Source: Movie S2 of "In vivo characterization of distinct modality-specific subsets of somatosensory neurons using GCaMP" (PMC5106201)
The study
The authors use genetically encoded calcium indicators (GCaMP3 and GCaMP6s) to record the activity of mouse dorsal root ganglion (DRG) sensory neurons, in culture and in live anaesthetised mice given mechanical, cold or heat stimuli to the paw.

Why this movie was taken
It is part of the in vitro tests of indicator sensitivity. DRG neurons from adult Pirt-GCaMP3 mice were dissociated, cultured for 15 to 40 h and perfused with extracellular solution. A neuron under perforated-patch voltage clamp, held at −60 mV, is given a train of 50 action potential-like pulses (2 ms, −60 to +50 mV) at 0.5 Hz, so the train lasts about 100 s. Companion movies use 1 and 10 Hz. Single greyscale panel: GCaMP3 fluorescence, brighter when calcium rises. Camera images on an inverted microscope, 40× oil objective; 144 frames at 1 frame per s (about 2.4 min), playback accelerated. No clock, scale bar or label is visible in the frames supplied; the pulse start time and the position of the stimulated cell are not given.

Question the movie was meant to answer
Does GCaMP3 fluorescence change in a cultured neuron given 0.5 Hz stimulation, and if so where, when and how?

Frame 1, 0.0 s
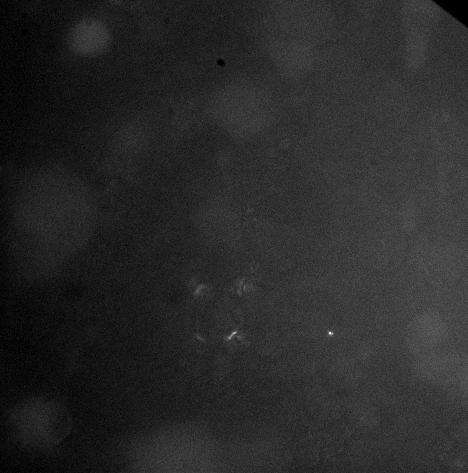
Dissociated DRG sensory neurons lie at or near rest here, with cytosolic calcium apparently low. GCaMP3 shows them only as faint, rounded glows of different sizes, consistent with cell bodies largely out of focus; no clear neurites are resolved. One smaller soma is brighter than the rest, but a single frame cannot separate higher calcium from more indicator or better focus. The sharp bright flecks are too compact and irregular to read as active cells.

In these mice the Pirt promoter drives GCaMP3 in nearly all DRG neurons. When calcium binds its calmodulin domain, the sensor folds around the M13 peptide and its fluorophore brightens. Resting calcium in such neurons, typically around 100 nM, lies well below the sensor's half-saturation, so dim cells are expected.

Each 2 ms pulse should open voltage-gated calcium channels, with much of the entry probably coming as the membrane returns to −60 mV and the inward driving force recovers. Buffers, membrane and ER pumps, and mitochondria then have about 2 s to clear that calcium. The experiment asks whether such small, widely spaced entries, singly or summed, raise calcium enough for GCaMP3 to report. The clamped neuron cannot yet be identified, and nothing here shows that pulses have begun.

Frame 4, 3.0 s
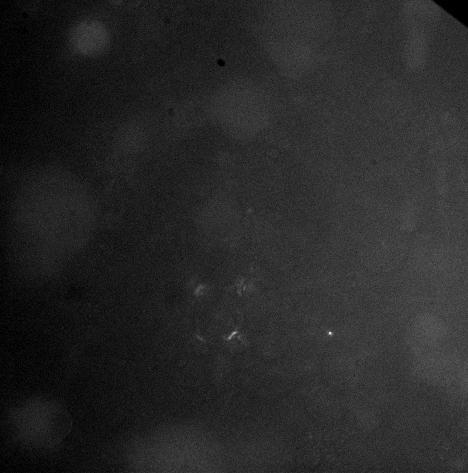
The neurons stay at their resting calcium level over these 3 s. No soma brightens beyond frame-to-frame flicker, and the brighter small cell holds steady relative to the rest, so its glow is a stable baseline and not a transient caught at the start. The whole field, including cell-free areas, dims by about 4%; a change shared this way points to illumination or bleaching and not to calcium leaving cells.

The sharp flecks keep their places around a faint rounded outline, which may be the edge of a dim cell. Nothing about this outline marks it as the clamped neuron, and it shows no response.

If the train had started, only one or two pulses would fit in this interval. Either it has not begun, or each pulse's calcium is too small, or buffered and pumped out too soon, for GCaMP3 sampled once per second to show. In cortical neurons, single spikes give only small GCaMP3 signals, so this silence alone cannot separate these possibilities.

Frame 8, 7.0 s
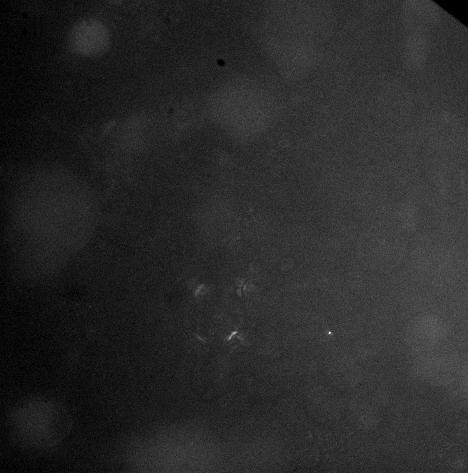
One neuron now takes up calcium: at 5 s a large, dim, out-of-focus soma and the blurred process leaving one side of it brighten together, while every other cell stays flat. The far stretch of the process, which passes beside a smaller dim soma, rises by about 30% in a single frame, falls most of the way back at 6 s and rises again at 7 s. The soma itself gains only about 3 to 5%. These percentages are diluted by background haze.

A step that repeats after 2 s, in one cell and its process only, is what pulses at 0.5 Hz should produce, so this is very probably the clamped neuron and the train has just begun. Two pulses fit the interval. Each one probably opens voltage-gated calcium channels over the soma, and the depolarisation spreads or fires into the process as well.

The process probably responds more strongly because a thin neurite has much more membrane for its volume than a soma, so the same entry raises calcium further. The small bright cell and the fleck-outlined cell do not take part.

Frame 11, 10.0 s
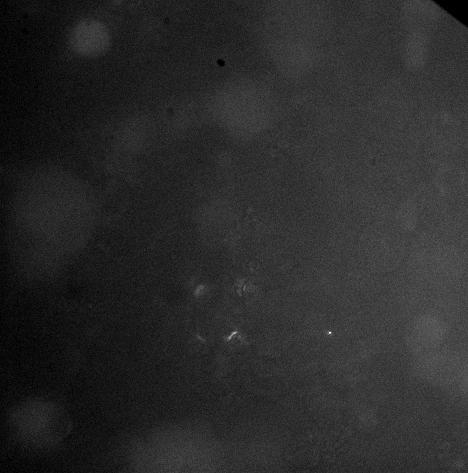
The responding neuron answers a third pulse at 9 s, so calcium is now clearly following the 2 s stimulus. Its process brightens by about 30% at 7 and 9 s and drops to below 10% at 8 and 10 s: most of each load is gone from it within about a second.

The soma pulses in the same frames, but with a different balance. Its peaks climb from about 5% to 7%, and at 8 and 10 s it keeps about 3%, so some calcium is still there when the next pulse arrives and the loads begin to add up. A slower fall is expected in a large cell body, where less membrane serves more cytoplasm and calcium must also diffuse inward, although sensor unbinding may contribute.

The whole field also brightens gently over these seconds, but cell-free areas share that slow drift and do not alternate. The other somata, including the small bright one and the fleck-outlined cell, show no pulse, which fits a stimulus delivered to one clamped cell without spread to its neighbours.

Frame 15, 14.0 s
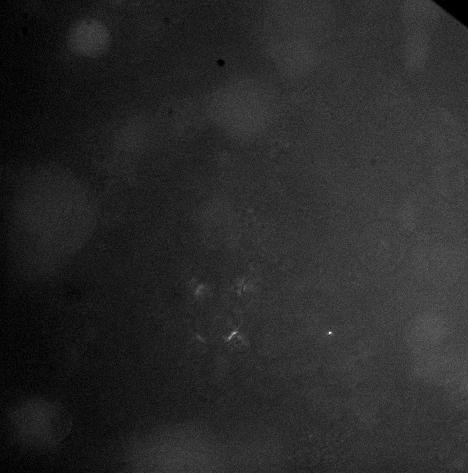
The clamped neuron goes on responding to each pulse, with peaks at 11 and 13 s, and its soma calcium is now building up. The soma's peaks rise from about 8% to 10% and its troughs from about 3% to 5%, so each load arrives before the last has been fully cleared. This is summation on a small scale: entry exceeds removal until the higher calcium drives the pumps hard enough to match it.

The process does not build up in the same way. Its peaks stay near 30% in the far stretch and it falls back to roughly 6 to 11% between pulses, so it largely resets each time. The same cell thus reports single pulses best in its neurite and their running total best in its soma.

No neighbouring soma alternates, even the dim one that the process passes, so the rhythm belongs to one neuron and is not an imaging flicker. Five pulses have been answered since 5 s.

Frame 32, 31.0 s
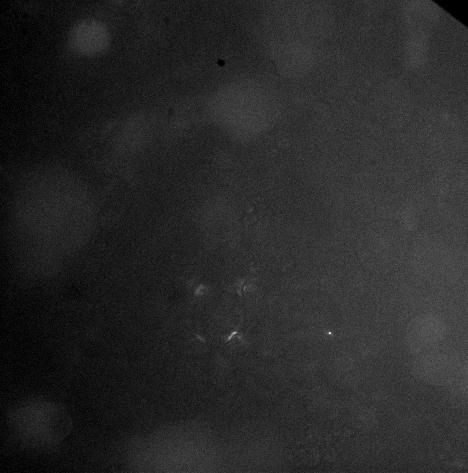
The clamped neuron settles into a balance between calcium entry and removal. By about 15 s its soma stops climbing and swings between roughly 11% above rest after a pulse and 6% between pulses, repeating this to 29 s. What each pulse brings in is now removed before the next, but from a raised level. In DRG neurons most of such recovery has been attributed to ER and plasma membrane calcium pumps, with mitochondria helping when loads are large (PMC6709205).

The process keeps pulsing on odd seconds, but its peaks ease from about 30% to the low twenties. From 30 s the contrast between alternate frames shrinks while the average stays high. The neuron has probably not stopped responding: a camera at 1 frame per s catches only two moments of each 2 s cycle, and a slight mismatch between frame and pulse timing would move those moments along the decay until the two look alike.

All other somata stay flat over these 17 s. About 14 pulses have been delivered since 5 s.

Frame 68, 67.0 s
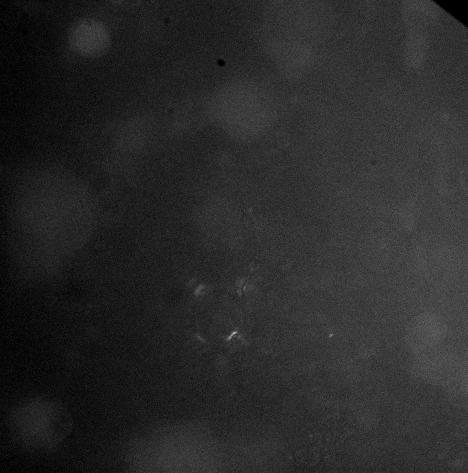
The clamped neuron keeps its raised calcium throughout and answers each pulse, though between about 31 and 37 s alternate frames look almost equal. The soma stays near 8 to 10% above rest during that stretch, so calcium has not fallen; the camera is then probably catching each transient at two similar levels. When the contrast returns, the bright frames fall on even seconds. That fits frames taken slightly slower than one per second, slipping by one frame against the pulses, and not a change in the neuron's own timing.

From 38 to 66 s the soma swings between about 11 to 12% and 7 to 9%, and the far stretch of the process between about 35 to 40% and 10 to 18%. The process looks stronger than before the slip, probably because frames now fall sooner after each pulse.

About 32 pulses have arrived and the soma has not climbed further, so removal still matches entry. The small bright cell, the fleck-outlined cell and the other somata stay flat.

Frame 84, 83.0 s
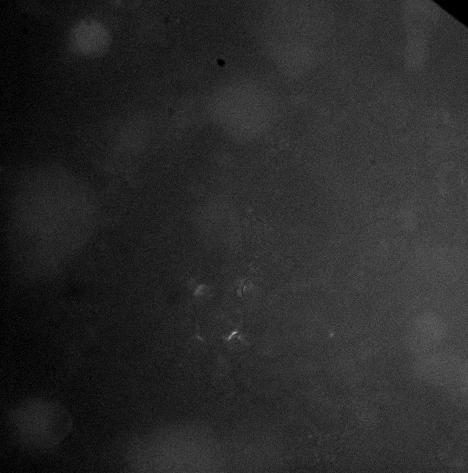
The clamped neuron still responds to every pulse, on even seconds from 68 to 82 s, and its soma holds a plateau: about 11 to 12% above rest after each pulse and 6 to 7% between them. After some 40 pulses there is neither further build-up nor failure, so calcium entry and removal remain matched at this rate.

The process still brightens with each pulse, but the far stretch now reaches about 25 to 30% instead of about 35%, and falls back to about 5 to 8%. Part of this decline is probably the camera catching each transient a little later in its decay. Slow inactivation of calcium channels with repeated pulses could contribute, but the movie cannot measure entry directly.

No other soma follows the rhythm, including the small bright cell and the fleck-outlined one, so the response remains confined to one neuron and its process.

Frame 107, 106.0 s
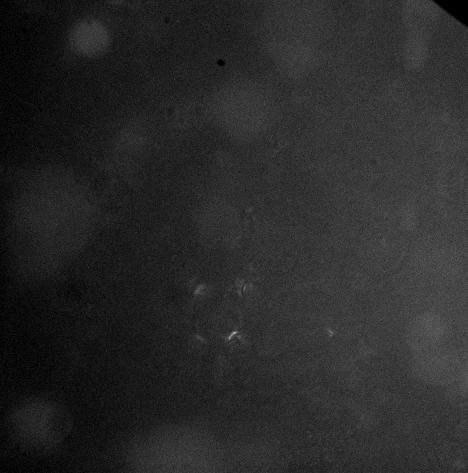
The clamped neuron reaches the end of its train and begins to clear its calcium. It answers pulses on even seconds up to 102 s, a little more weakly than before: the soma peaks at about 9 to 11% and the far process at roughly 17 to 25%. Counted from 5 s at one every 2 s, that is essentially the full 50 pulses.

Then no further rise comes. The soma falls from about 9% at 102 s to 5%, 3%, 2% and 1% at 103, 104, 105 and 106 s, losing nearly half in the first second. The process falls faster, from about 17% to 4% in one second. This free decay shows directly why the soma carried calcium over between pulses: about a third of its signal is still there after 2 s, whereas the process has almost emptied.

GCaMP3's own unbinding takes a fraction of a second in solution (PMC4630588), so this fall probably reports mostly calcium removal by pumps and buffers. The neighbouring somata show neither the pulses nor the decay.

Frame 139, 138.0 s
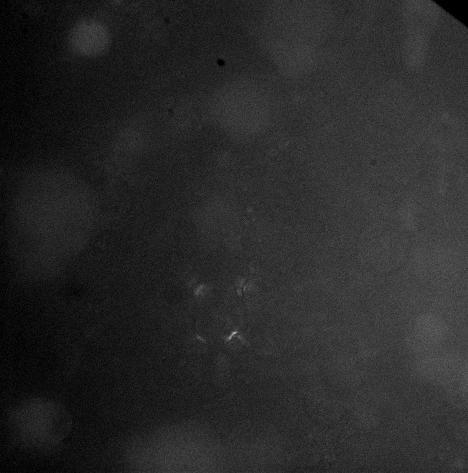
The clamped neuron is back at rest. Its soma loses the last 1% by about 108 s and then stays flat to 138 s, at the same GCaMP3 level as before the first pulse. Its process is equally quiet: the 2 s alternation that filled the train is gone from the whole cell.

This silence is a useful control inside the movie. The camera and the slow flicker of the field continue unchanged, so the earlier alternation came from the pulses and not from imaging. The full return to baseline also means that about 50 pulses at 0.5 Hz left no lasting calcium load, and that bleaching of the sensor was too slight to notice.

The small bright soma, the fleck-outlined cell and the other large somata stay as they were throughout, with no late response to their neighbour's activity.

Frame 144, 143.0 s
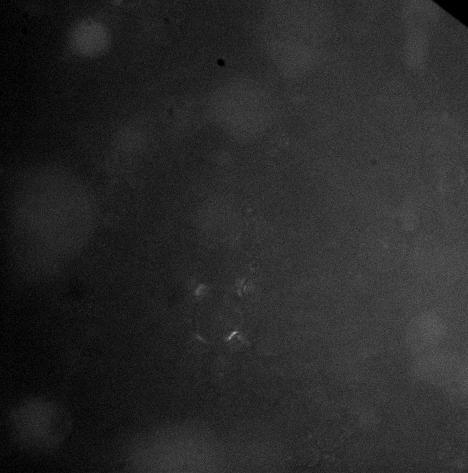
The neurons end the movie at rest. Over these last 5 s the clamped neuron's soma and process keep the same GCaMP3 level they had before the first pulse, with no alternation and no slow drift of their own, and the silent neighbours are unchanged too.

More than 35 s after the last pulse, the stimulated cell shows no after-response, such as a late wave of calcium released from internal stores, and no sign of injury, which would probably leave calcium raised. Its calcium handling has therefore coped with the whole train: each pulse gave a small rise, the soma held a modest plateau, and both disappeared once the pulses stopped.

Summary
In these DRG neurons the Pirt promoter drives GCaMP3, which brightens when calcium binds it. One neuron, a large, dim, out-of-focus soma with a process leaving one side, responds to the pulses; it is very probably the clamped cell, although no pipette is visible.

All cells rest until about 4 s. At 5 s the soma and process brighten together, and they then brighten once every 2 s until 102 s. The far stretch of the process jumps by about 30% and largely resets between pulses. The soma gains about 3% at first, builds up over some six pulses and reaches a plateau by about 15 s, swinging between roughly 11% and 6% above rest. After the last pulse the soma loses nearly half its signal in 1 s and is at baseline by about 108 s. It stays there to the end.

The small bright soma, the fleck-outlined cell and the other somata never follow the pulses. A compact bright point away from the somata fades with no 2 s rhythm and is probably a particle.

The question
Yes, GCaMP3 fluorescence changes at 0.5 Hz. Where: in one soma and its process. When: from 5 to about 102 s, which fits 50 pulses at 2 s. How: as a small transient for each pulse, on a modest raised plateau in the soma, both reversing when the train ends. The percentages are of total signal, including background haze, so the true change in the cell is larger.

The response is easy to miss by eye, because the field flickers by several percent. Dividing out that shared flicker reveals it, and the same measure finds no rhythm in neighbouring cells or after the train. In the companion movies of the same field, the same soma rises by about 35% at 1 Hz and by about 170% at 10 Hz, so its response grows steeply with rate. The movie shows calcium level, not entry or removal separately.

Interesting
First, the process reports single pulses and the soma reports their sum. A thin neurite has more membrane for its volume, so calcium should rise more and leave faster there; in cultured hippocampal neurons too, depolarisation-evoked calcium signals develop faster in dendrites (PMC9795003). I am sure of the difference in signal, less of its cause. Faster confocal imaging of both compartments would test it.

Second, about a third of the soma's signal remains 2 s after the last pulse. That explains the plateau, and why faster trains sum to much more. ER and plasma membrane pumps are the likely clearers, as in other DRG neurons (PMC6709205). Blocking each in turn, with thapsigargin or a high-pH bath, should raise the plateau or slow the decay.

Third, the bright frames move from odd to even seconds, with little alternation near 31 to 37 s. This is most simply a small mismatch between camera and pulse timing, about one frame over the train, and not a pause by the neuron. It also accounts for part of the slow decline in the process's peaks; channel inactivation may add to it. Recording the calcium current and imaging at 10 frames per s would separate the two.

